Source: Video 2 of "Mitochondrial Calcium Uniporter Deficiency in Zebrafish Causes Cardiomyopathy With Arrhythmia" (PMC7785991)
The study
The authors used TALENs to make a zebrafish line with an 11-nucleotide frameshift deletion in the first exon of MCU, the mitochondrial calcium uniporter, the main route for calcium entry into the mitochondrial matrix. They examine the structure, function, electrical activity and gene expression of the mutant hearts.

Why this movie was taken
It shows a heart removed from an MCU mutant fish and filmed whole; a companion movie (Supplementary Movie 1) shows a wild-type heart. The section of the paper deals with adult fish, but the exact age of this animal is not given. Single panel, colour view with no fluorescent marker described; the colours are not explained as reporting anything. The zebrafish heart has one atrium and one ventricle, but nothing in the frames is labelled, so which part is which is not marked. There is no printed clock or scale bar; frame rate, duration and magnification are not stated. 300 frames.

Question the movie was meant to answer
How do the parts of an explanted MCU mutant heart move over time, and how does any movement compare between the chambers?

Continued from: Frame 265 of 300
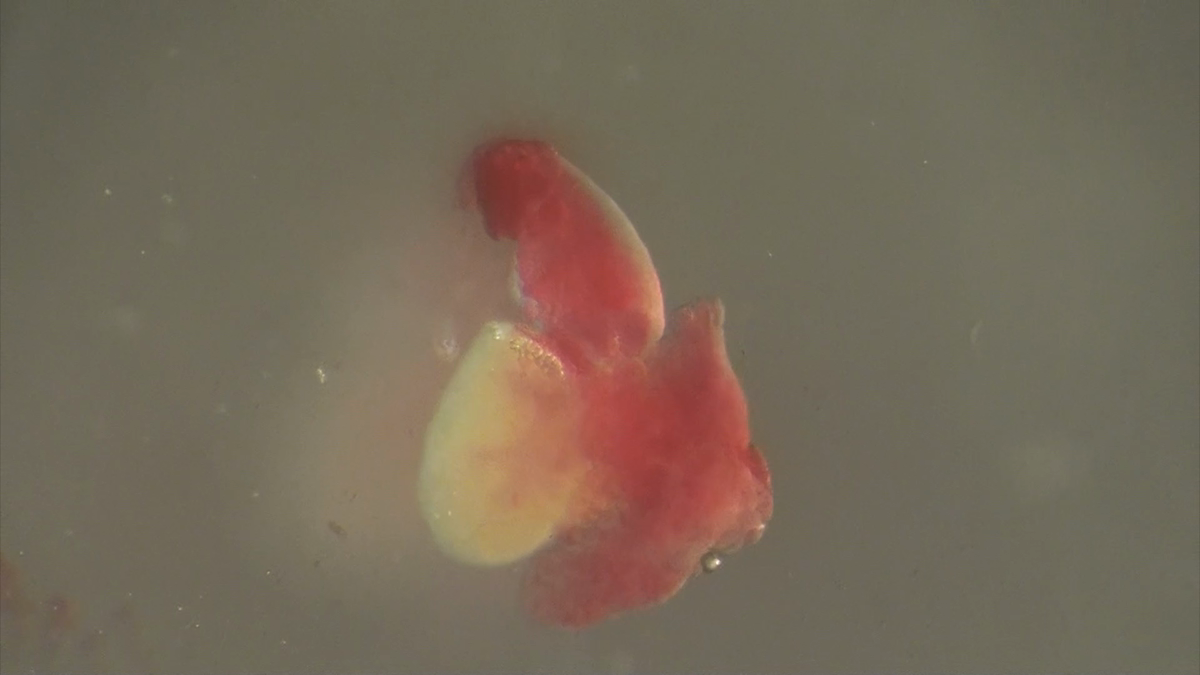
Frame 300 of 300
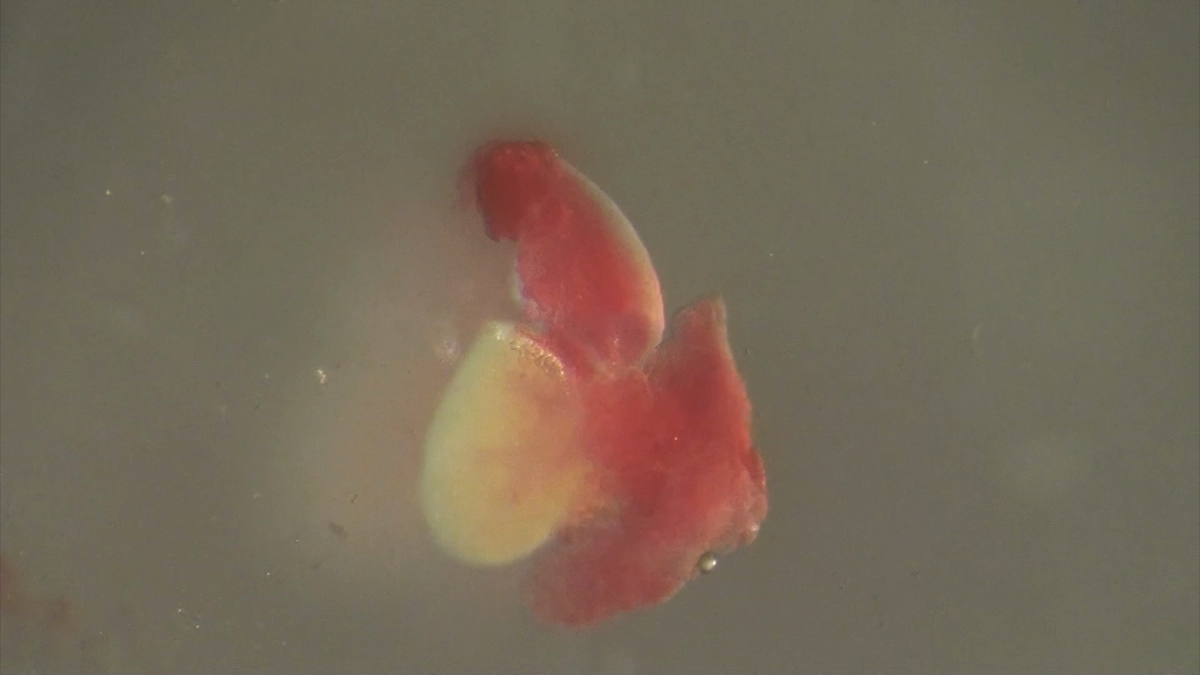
The mutant heart ends the recording with its atrial rhythm intact. Atrium and ventricle finish in the same quiet, pale phase they occupied 19 frames earlier, just before another atrial contraction would be due. In the last cycle the atrium bulges abruptly, the ventricular blush peaks about three frames later, and the base rises and the bulbus swings inward as the chamber swells. Then the base drops, the streaks fade and the bulbus moves back outward.

About 16 cycles fit the movie, every one with an atrial beat and a ventricular filling, so pacemaking and atrial contraction can proceed without normal MCU. The ventricle enlarges slightly with each atrial beat and goes back to rest, but never visibly shortens beyond that. In the companion wild-type heart, filling is followed by a clear inward movement of the ventricular wall. The mutant ventricle is therefore probably not contracting, or too weakly to move its wall, although low filling in a drained explant could also hide a small beat. So short a recording could also miss intermittent pauses.

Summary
This isolated MCU-mutant heart keeps a regular intrinsic rhythm, presumably set by pacemaker cells at the atrial inlet. Atrial contractions begin every 18 or 19 frames from frame 1 to 300 (roughly 16 cycles), with no dropped cycle and no loss of amplitude. In each cycle the presumed atrium abruptly shortens at its tip while its outer wall bulges (first seen starting near frame 19). Blood then blushes between the trabeculae of the presumed ventricle, peaking about three frames later. The ventricle enlarges by about 3% in projected area and its base rises while the bulbus swings inward. All of this returns to rest about 13 frames after the atrial onset, and the tissue is quiet until the next cycle.

The ventricle never visibly becomes smaller than its resting size. Its movement is therefore best explained by atrial beats pushing blood into a quiet ventricle, which stretches and then recoils. Conduction of the beat to the ventricle is not shown. Chamber size and pallor stay stable throughout.

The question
The movie shows a beating atrium and a ventricle with no visible contraction of its own. The two share one rhythm of movement, but the ventricular part, a blush with slight swelling and recoil, follows the atrium and needs no ventricular activity. The companion wild-type heart has the same layout and shows what is missing. There, atrial contraction also pushes the ventricular free wall outward, but the wall then moves inward past rest by roughly 4% of the chamber's width and stays in for about 14 frames of a 34-frame cycle. The mutant has the outward push without the inward stroke. A contraction too weak to move the wall, or hidden by poor filling, cannot be excluded. Absolute rates cannot be compared without a known frame rate, and one heart of each genotype cannot establish the effect of the mutation. Chamber identities rest on layout and movement, because nothing is labelled.

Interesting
First, the ventricle seems quiet while the atrium beats, through failed atrioventricular conduction, inexcitable muscle, failed excitation–contraction coupling or damage during explanting. Confidence is high that no wall contraction is visible, moderate that the ventricle is mechanically silent, and low for the cause. Optical mapping of voltage and calcium in both chambers, with direct ventricular pacing, would separate these causes.

Second, the atrial outer wall bulges while its tip shortens. Contraction may be uneven, with stronger muscle pushing blood into a weaker or thinner region, or the chamber may simply change shape around trapped blood. The wild-type atrium also deforms unevenly, so this need not be a defect. Confidence is moderate to high for the movement and low for the cause. Regional strain tracking and activation maps against wild-type siblings would test it.

Third, the atrial rhythm is very regular without normal MCU, so basal pacemaking may not need it, or another calcium route may compensate, as in zebrafish cones, where losing MCU reduces but does not abolish mitochondrial uptake (PMC7525533). Confidence is high for regularity here and low for the mechanism, from one short recording. Longer recordings with isoproterenol, plus matrix calcium imaging, would reveal pauses or lost adrenergic reserve.

